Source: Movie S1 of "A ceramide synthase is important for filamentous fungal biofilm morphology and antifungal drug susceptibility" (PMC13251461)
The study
The authors compare gene expression in submerged biofilms and shaken planktonic cultures of two reference strains of this filamentous fungal pathogen, AF293 and CEA10. They then delete a selected gene, barA, which is predicted to encode a ceramide synthase (an enzyme that makes ceramide lipids), and study the mutants.

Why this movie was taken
It is live time-lapse imaging of submerged cultures of the AF293 background, used to make measurements of growth. Left panel: AF293 (wild type). Right panel: AF293 ΔbarA (barA deleted). Transmitted light only, with no fluorescent marker; grey levels show the optical contrast of the cells. Images cover the bottom 50 µm of the culture, every 10 min, from 5 h to about 26 h after inoculation with conidia (spores). The printed clock reads hours:minutes, from 05:00 to 26:10. The scale bar is stated to be 100 µm.

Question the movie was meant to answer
How do the two strains grow over time from conidia, and do they differ in timing, growth or form?

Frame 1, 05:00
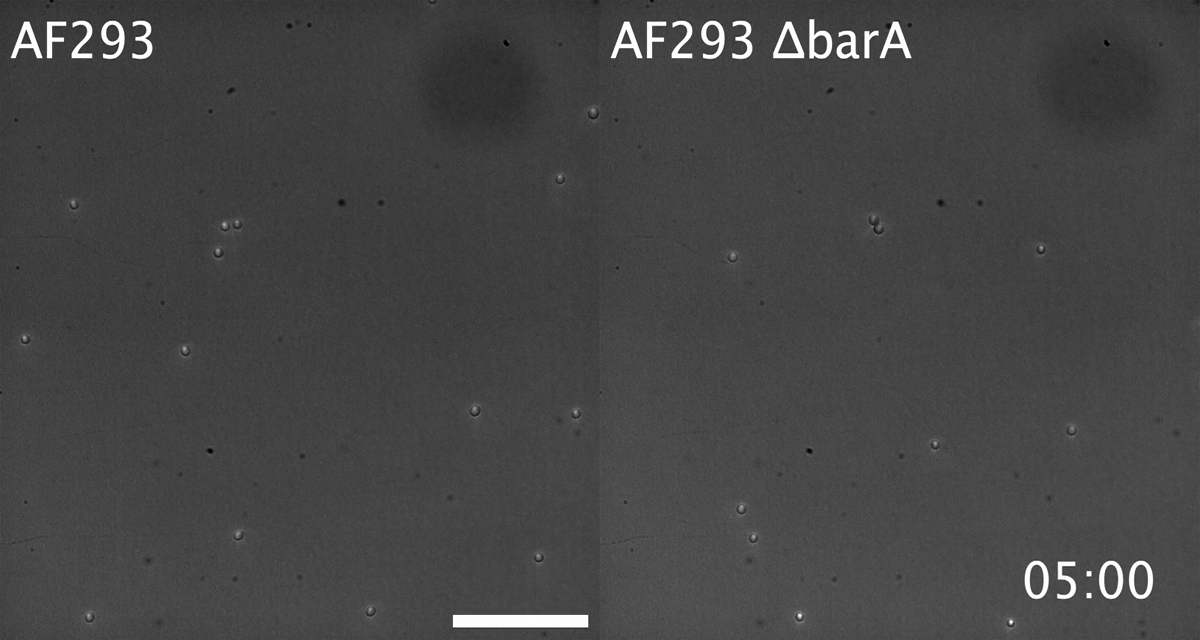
Both cultures start as isolated conidia of *Aspergillus fumigatus* that have settled to the bottom of the submerged culture. A conidium is normally dormant. With water and nutrients it resumes metabolism, takes up water and swells evenly in all directions, then picks one site on its wall and pushes out a germ tube. That tube becomes a hypha, which extends only at its tip, where secretory vesicles deliver membrane and wall-building enzymes, and branches behind the tip. In a submerged biofilm, many hyphae interweave into a mat held in extracellular matrix.

The deleted gene, barA, is predicted to encode a ceramide synthase. In other filamentous fungi, ceramide-derived sphingolipids help organise sterol-rich membrane at the tip and keep growth polarised, so losing it could plausibly delay germ tubes, slow extension or alter branching. The movie can test form and timing, but not lipids directly.

At 5 h, both strains are still round and unpolarised: roughly a dozen wild-type and ten mutant cells, none with a visible germ tube. They look about 6 µm across, against 2–3 µm for typical resting conidia, so they have probably begun swelling, although the optical halo inflates that estimate. The dark specks repeated in both panels are not cells. No strain difference is evident yet.

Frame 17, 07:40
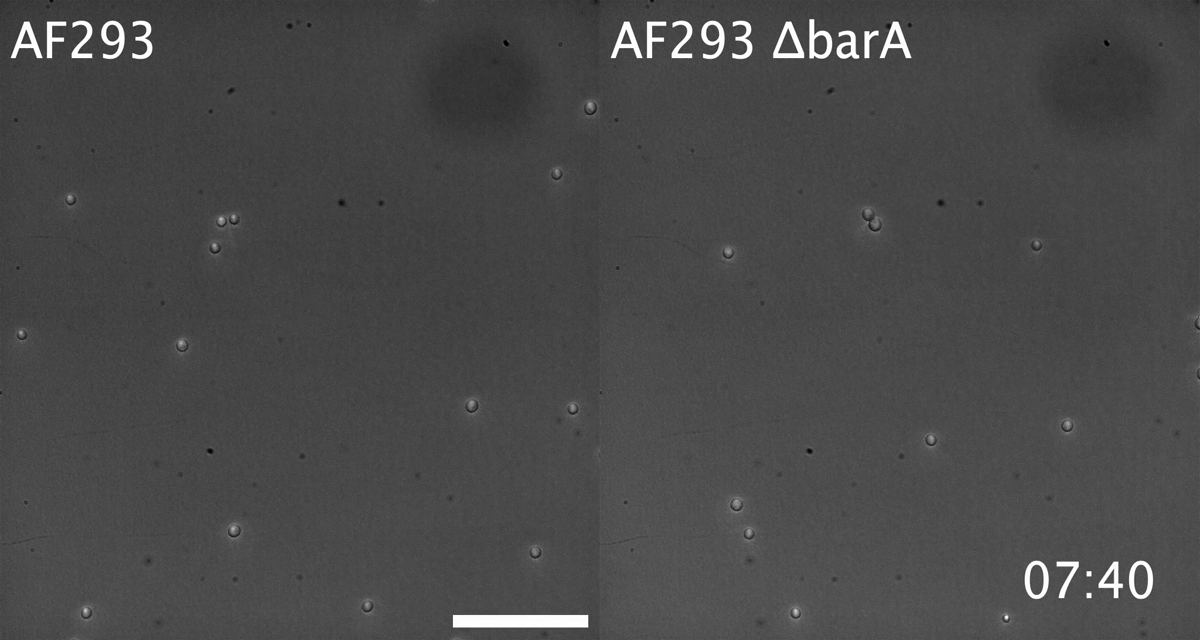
Conidia of both strains are still in isotropic growth: they enlarge evenly without having chosen a site for a germ tube. Over 2 h 40 min, most go from roughly 6–7 to 8–9 µm across, halo included, with no sudden step. Even a one-quarter gain in diameter would nearly double cell volume, so this is substantial growth. In *A. fumigatus* generally, swelling conidia break down stored trehalose and mannitol, take up water, and loosen and rebuild the wall as the outer hydrophobin and melanin layers are disrupted. The same is probably happening here, but transmitted light cannot show it.

Cells within each strain are not synchronous; one wild-type conidium and one mutant conidium near the bottom edge remain noticeably small. ΔbarA cells swell about as much as wild type, so barA does not appear to be needed for leaving dormancy or for isotropic expansion. Any need for it in polarised growth is still untested, because no germ tube has emerged in either strain.

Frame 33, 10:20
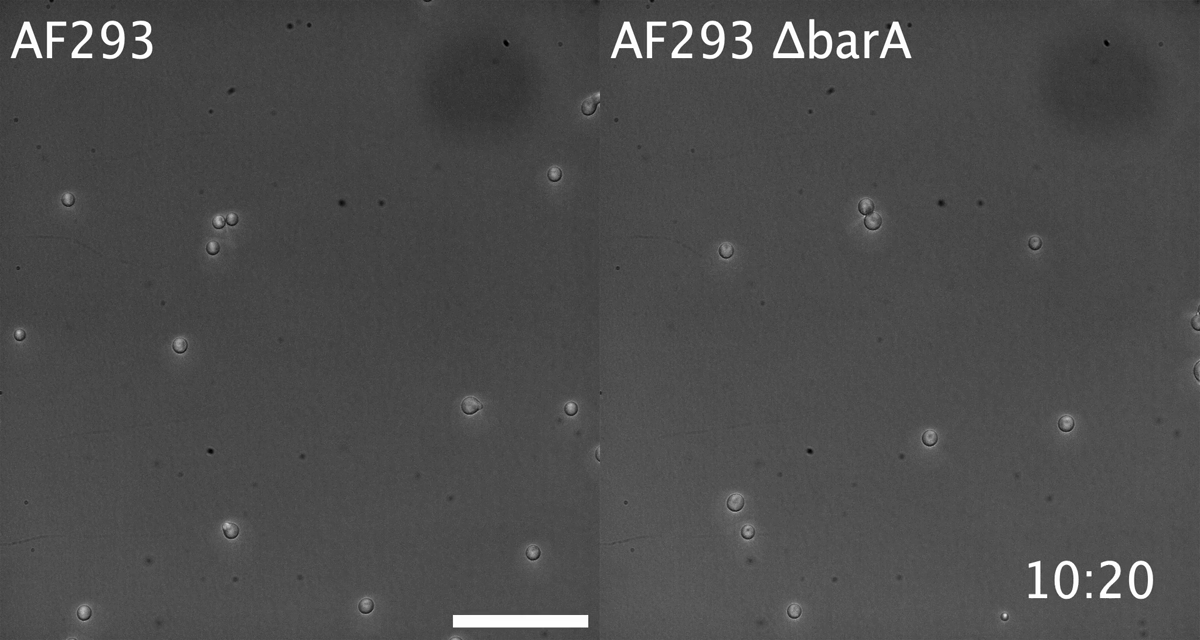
The first wild-type conidia are now breaking symmetry, switching from even swelling to polarised growth. One at the upper right edge bulges outward from about 09:30–09:50, and by 10:20 another in the right half has become pear-shaped, with a short, pointed outgrowth. A third, lower in the field, has a small bump from about 09:50 that may be a tube rising toward the observer. Underneath, Cdc42-type GTPases, actin and secretory vesicles are probably focusing wall synthesis on one cortical site, as in other filamentous fungi.

Most ΔbarA conidia are still enlarging and remain round, many now roughly 11–13 µm across with halo. An edge cell may carry a small projection, but it is cut off by the field. This could be an early delay in polarisation, with growth still spread around the wall, but most wild-type cells are also round and the sample is small. The one tiny mutant conidium has not swollen, so it has not visibly left dormancy; round shape alone cannot tell a viable, late cell from a dead one.

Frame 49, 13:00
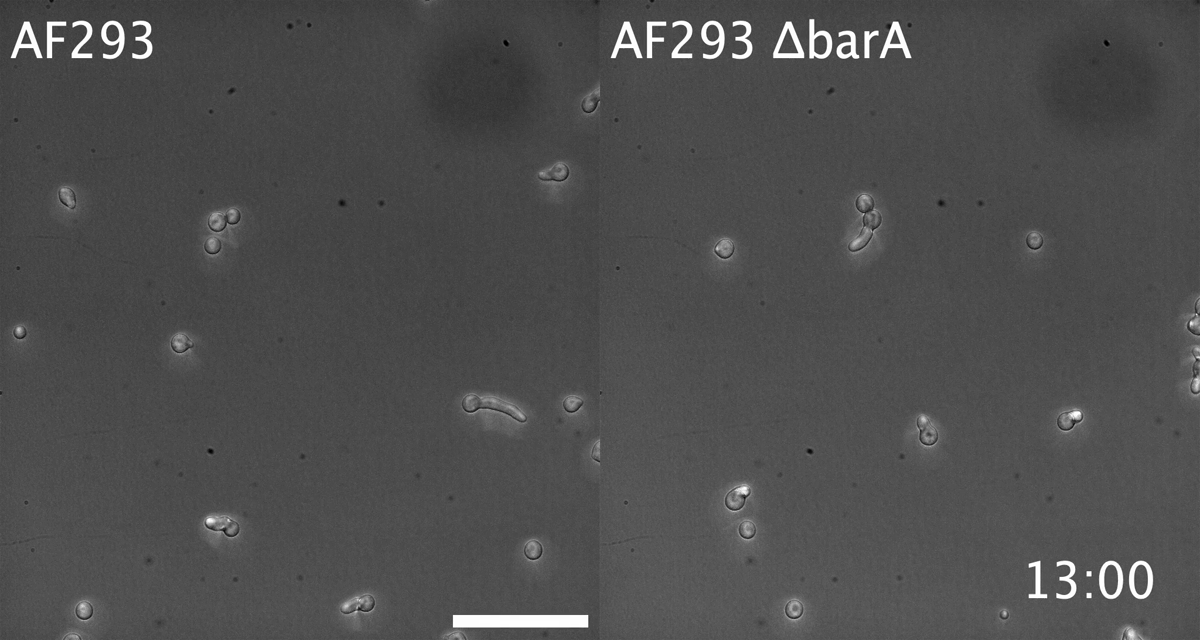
Germination now spreads through both strains as conidia pass from even swelling to sustained polarised growth. The leading wild-type cell turns its short point into a gently curved germ tube roughly 35 µm long. The tube appears to lengthen faster after 11:40, while the spore body barely enlarges, consistent with wall synthesis shifting to the tip. Actin-guided vesicle delivery is probably becoming established there, but is not visible here.

ΔbarA conidia also polarise: one in the touching pair begins a germ tube at about 10:50, reaching roughly 20 µm, and several others form stubby outgrowths between 11:10 and 12:30. By 13:00, about half the cells in each strain have broken symmetry, which weakens my earlier suggestion of delayed polarisation in the mutant. barA is evidently not essential for germ-tube emergence.

The longest mutant tube is shorter, but this compares single cells. Bright, short tips in both strains may be growing out of the focal plane, hiding their true length.

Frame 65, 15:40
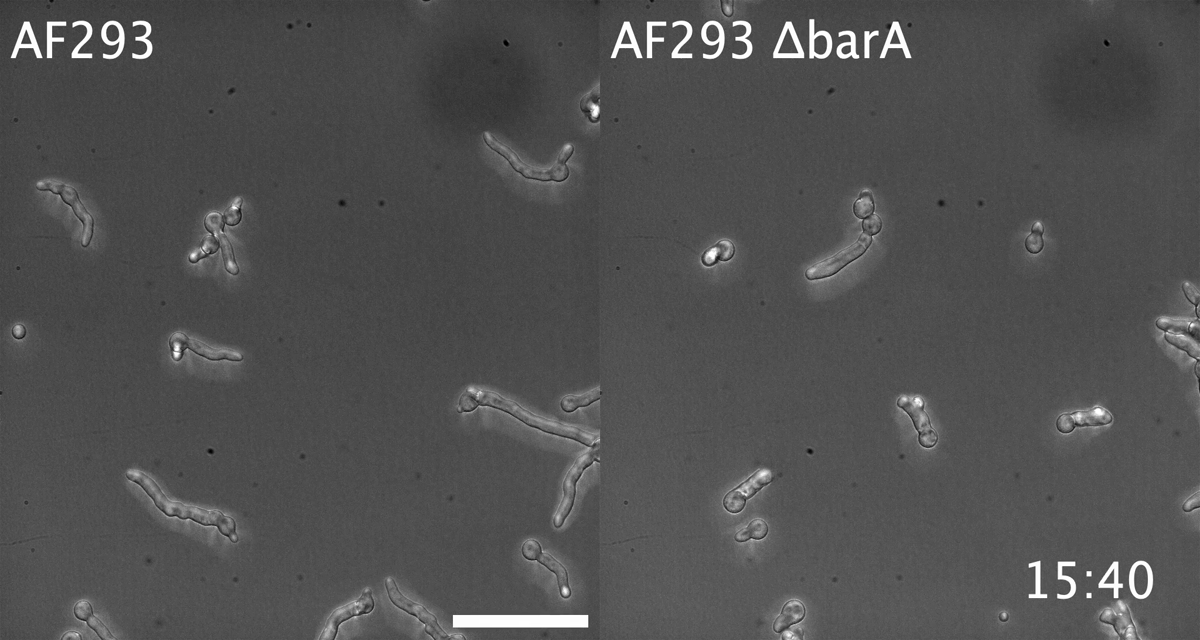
Wild-type germ tubes are now in sustained tip growth, whereas ΔbarA cells polarise but extend less. The leading wild-type tube advances at about 35 µm/h until it reaches the field edge around 14:40, while the leading mutant tip covers only about 40 µm in 2 h 40 min, roughly 15 µm/h and less than half that rate. Other mutant tubes also remain short and blunt, and from about 15:10 one of them flattens and splits into two lobes at its apex.

Germ-tube emergence is nearly complete in both strains. The last two cells of the wild-type cluster of three emerge at about 14:30–14:50, and the last mutant cells at about 14:30–15:20, so any mutant delay is small. The clearer difference is slow elongation. Altered sphingolipids may weaken the tip's vesicle-delivery zone, as loss of the related Bar1 enzyme does in *Fusarium* (PMC3084840), but growth out of the focal plane could shorten several mutant tubes.

Several wild-type conidia make a second germ tube, sometimes opposite the first, suggesting that new polarity sites are being established; mutant cells mostly have one. One small conidium in each strain remains ungerminated.

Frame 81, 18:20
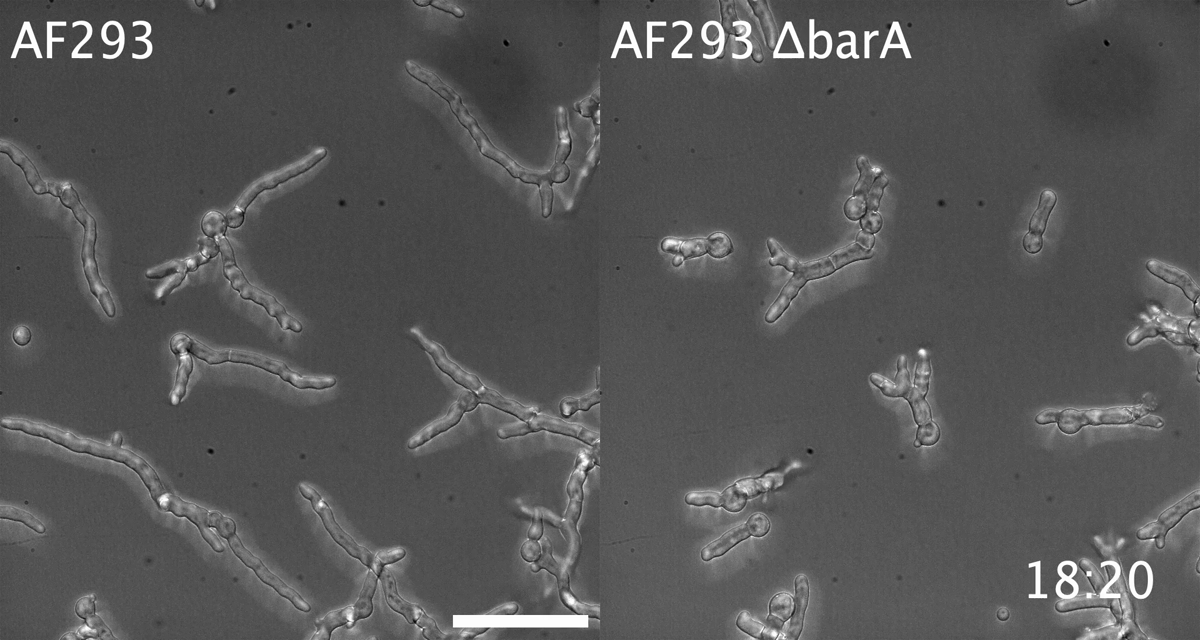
Wild-type germ tubes are maturing into hyphae, while ΔbarA cells split their tips, gain less length, and in one case burst. The long wild-type hypha in the lower left advances at about 35–40 µm/h and its opposite tube at about 30, against 15–20 µm/h for the leading mutant tip. Wild-type neighbours first touch at about 16:20–16:40.

That mutant tip forks between about 16:20 and 17:00, and the lobed one becomes three short arms. The wild-type hypha instead starts a side branch far behind its tip. Altered membrane lipids may destabilise the mutant's vesicle-delivery zone, but one short wild-type tube also forks, so this is a tendency at most.

A third mutant germling forks, and between 17:10 and 17:20 one prong bursts: a granular cloud appears at its end while the sister prong thins and stops, as if turgor were lost. A weak apical wall is a possible cause. The opposite tube keeps growing, so damage stays local. In *A. fumigatus*, Woronin bodies plug septal pores after injury (PMC5345055); thin cross-lines in both strains are probably septa.

Mutant cells now also make second germ tubes. The small round conidium of each strain is enlarging, so both are late rather than dead.

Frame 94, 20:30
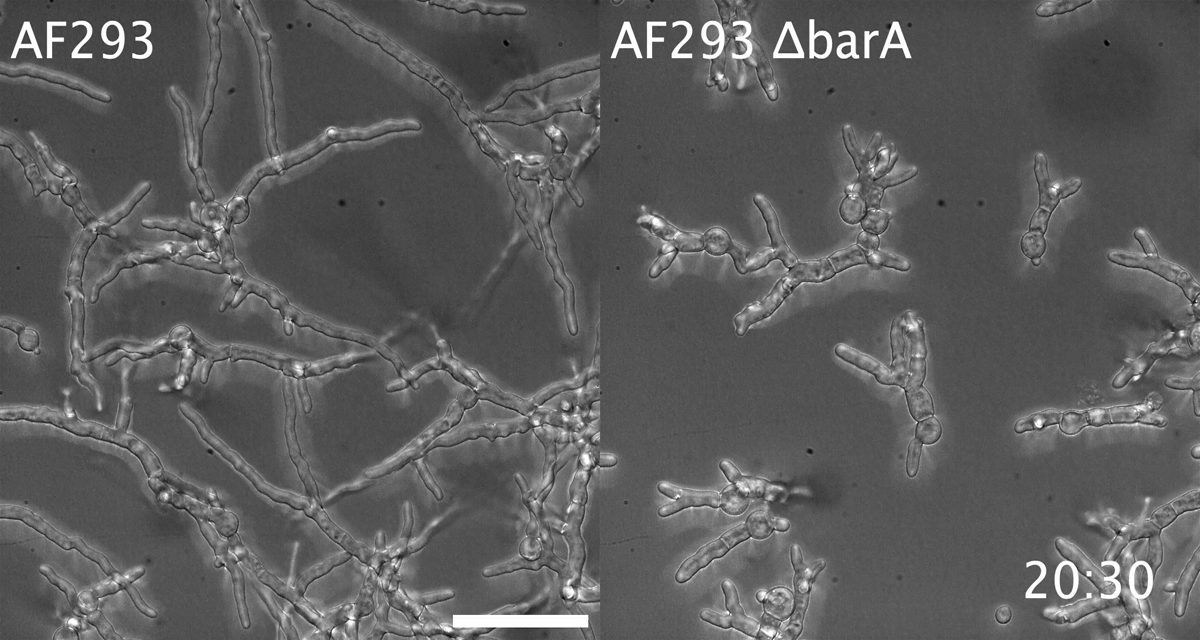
Wild-type hyphae are building a network: older tips keep extending at about 35–40 µm/h, and subapical compartments start new tips of their own. In the lower left, the side branch first seen at 18:20 lengthens by about 45 µm, and a new hypha leaves the central spore body around 18:40 and grows to roughly 90 µm. With more tips, total growth accelerates. Contacts and crossings, until now confined to the field edges, spread through the centre from about 19:50, an early step toward a biofilm mat; fusion and matrix cannot be judged here. The late wild-type conidium pushes out a germ tube at about 18:50–19:00.

ΔbarA cells also add tips and second tubes, but most tips gain only about 10–16 µm/h, so colonies stay compact and mostly separate. At least two more germlings fork at the apex, strengthening my earlier tip-splitting suggestion.

The burst germling loses a second compartment between 20:10 and 20:20: granules scatter beside its spore body, which shrinks and pales, and the cross-walls on both sides bow into it. The neighbours therefore still hold turgor behind sealed septa. No traced wild-type hypha bursts, but one mutant germling cannot prove a wall defect.

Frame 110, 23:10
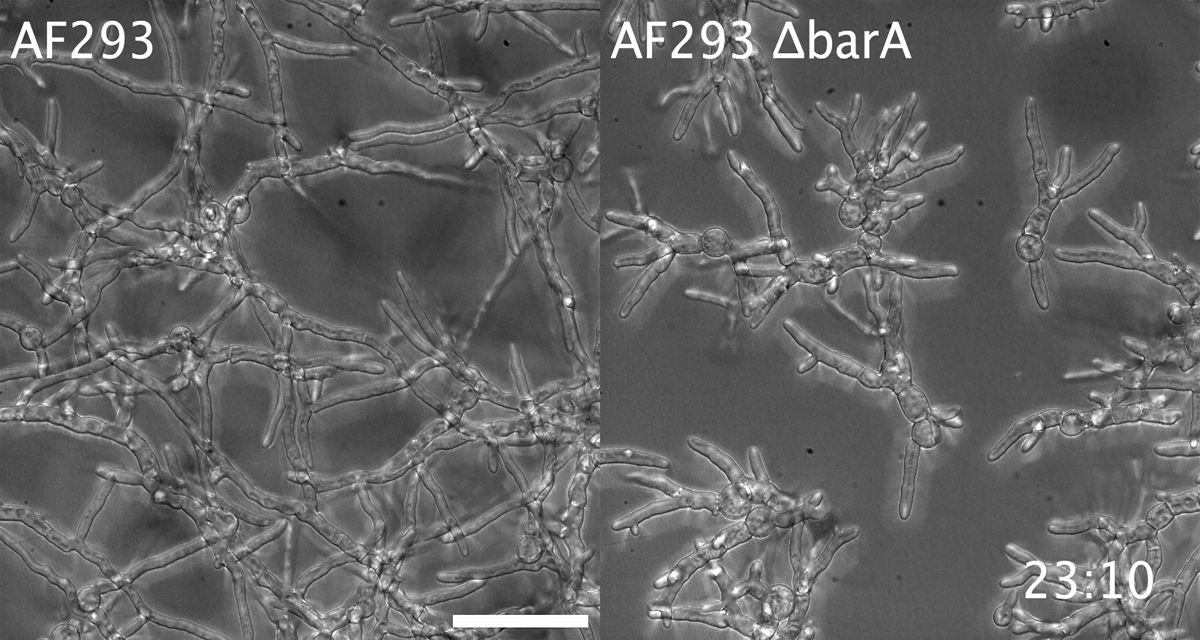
Wild-type tips are slowing together as their mat fills, while ΔbarA colonies grow on as compact, brush-like tufts. Wild-type branches now cross repeatedly, and a sheaf of nearly parallel hyphae rises from one junction from about 21:10. Several tips slow in step: from 30–40 µm/h before 22:30 to about 20 µm/h or less by 23:10, whichever way they point. Because tips that stay sharply focused slow too, tilting out of the plane is not enough to explain it. A shared cause such as falling oxygen or nutrients is a plausible guess; *A. fumigatus* biofilms are known to turn down respiration genes by 24 h (PMC12724364). Dark, blurred shadows suggest that other hyphae grow above the focal plane.

ΔbarA tips keep a steady 11–16 µm/h, so growth is persistently slow rather than arrested. One germling turns a small nub opposite its first tube into a straight tube about 35 µm long, showing that bipolar germination still works. The burst germling recovers: its intact opposite tube extends at about 12 µm/h and starts a side branch near 22:00. The tiny conidium finally polarises at about 21:30 and has a clear tube by 22:00. Central mutant colonies now touch or overlap, updating my "mostly separate" description.

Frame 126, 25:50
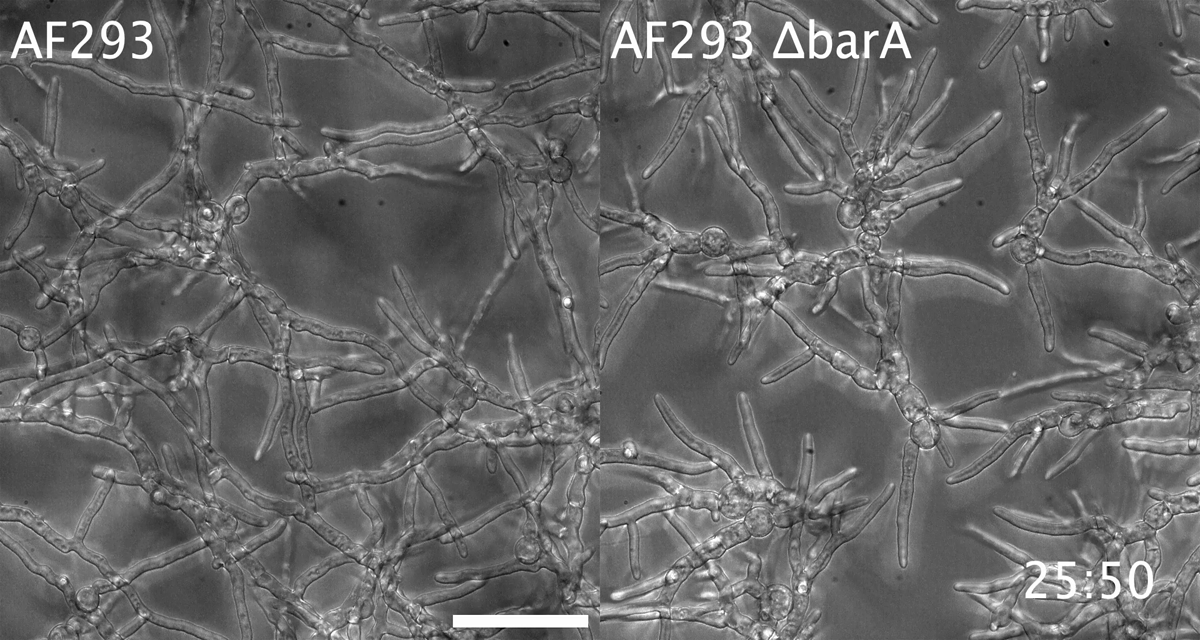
Wild-type growth stops at the base of the mat, while ΔbarA colonies keep expanding and join up. Most traceable wild-type tips, including those in the central sheaf, gain only about 4–11 µm in 2 h 40 min and one gains about 23; nearly all of it comes before 24:30, and the large central gap stays open. Many stopped tips remain in focus, so their arrest is real. Local hypoxia or nutrient depletion is a plausible brake. It need not mean whole-culture arrest: blurred shadows deepen, and in 24 h biofilms of this strain hyphae run along the surface in the bottom 50 µm and turn upward above it (PMC8545126).

ΔbarA tips still advance at about 12–15 µm/h, now outpacing the wild-type tips visible here. Two short nubs on the central spore body become straight arms about 50–55 µm long, and both reach hyphae of the neighbouring colony by 25:50, although contact or fusion is uncertain. Tufts now radiate longer, straighter arms, showing that ΔbarA tips can sustain polarity. A later, smaller mat probably delays local depletion, so the mutant resembles a slower, more compact route to a mat.

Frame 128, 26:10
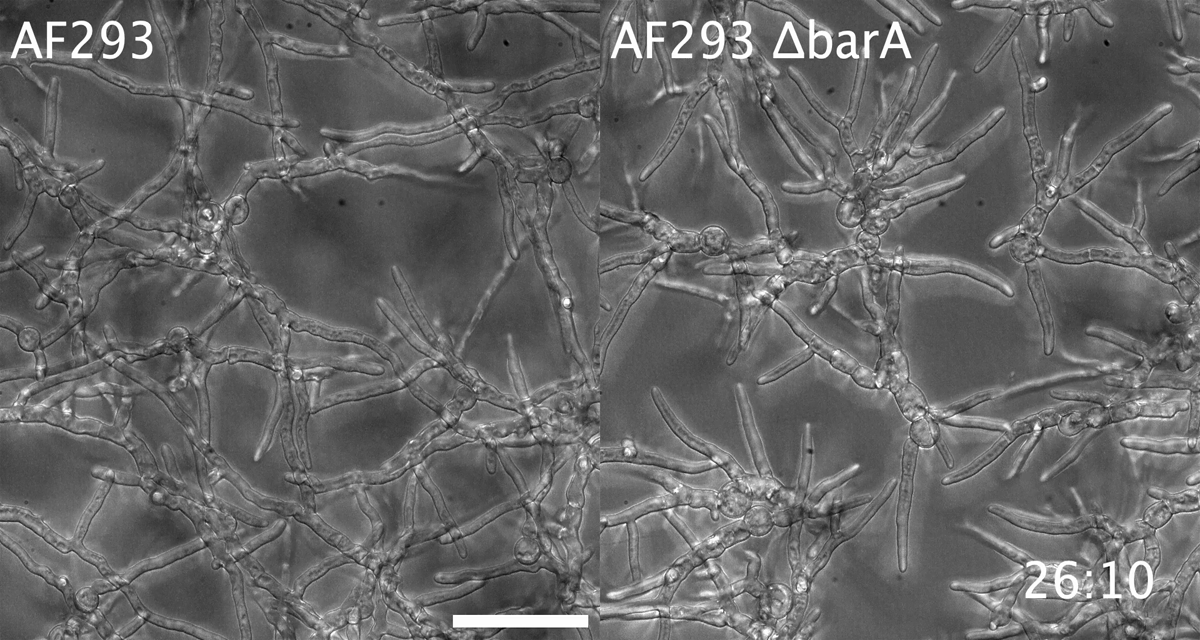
Little changes in these last 20 minutes, and the contrast between strains holds. ΔbarA tips still extend: the downward arm from the central spore body and several arms of the neighbouring tufts gain about 4 µm, close to their earlier 12–15 µm/h, while the two central arms that met the next colony barely advance. Wild-type tips in this plane, including the central sheaf, show no measurable advance. Their hyphae keep intact outlines and granular contents, so the stall looks like arrested tip growth rather than lysis. Local hypoxia or nutrient depletion remains a guess, and growth may continue above the focal plane.

Across the movie, ΔbarA conidia swell, germinate, septate and branch, so barA is not essential for these steps. The clearest defect is slow elongation with more compact, often tip-split branching, plus at most a modest germination delay and one germling that burst twice. Altered ceramides probably weaken focused secretion at the tip, as in *Fusarium* lacking the related Bar1, where the vesicle cluster at the tip is no longer consistently seen (PMC3084840), but lipids were not imaged here, and this is one field per strain.

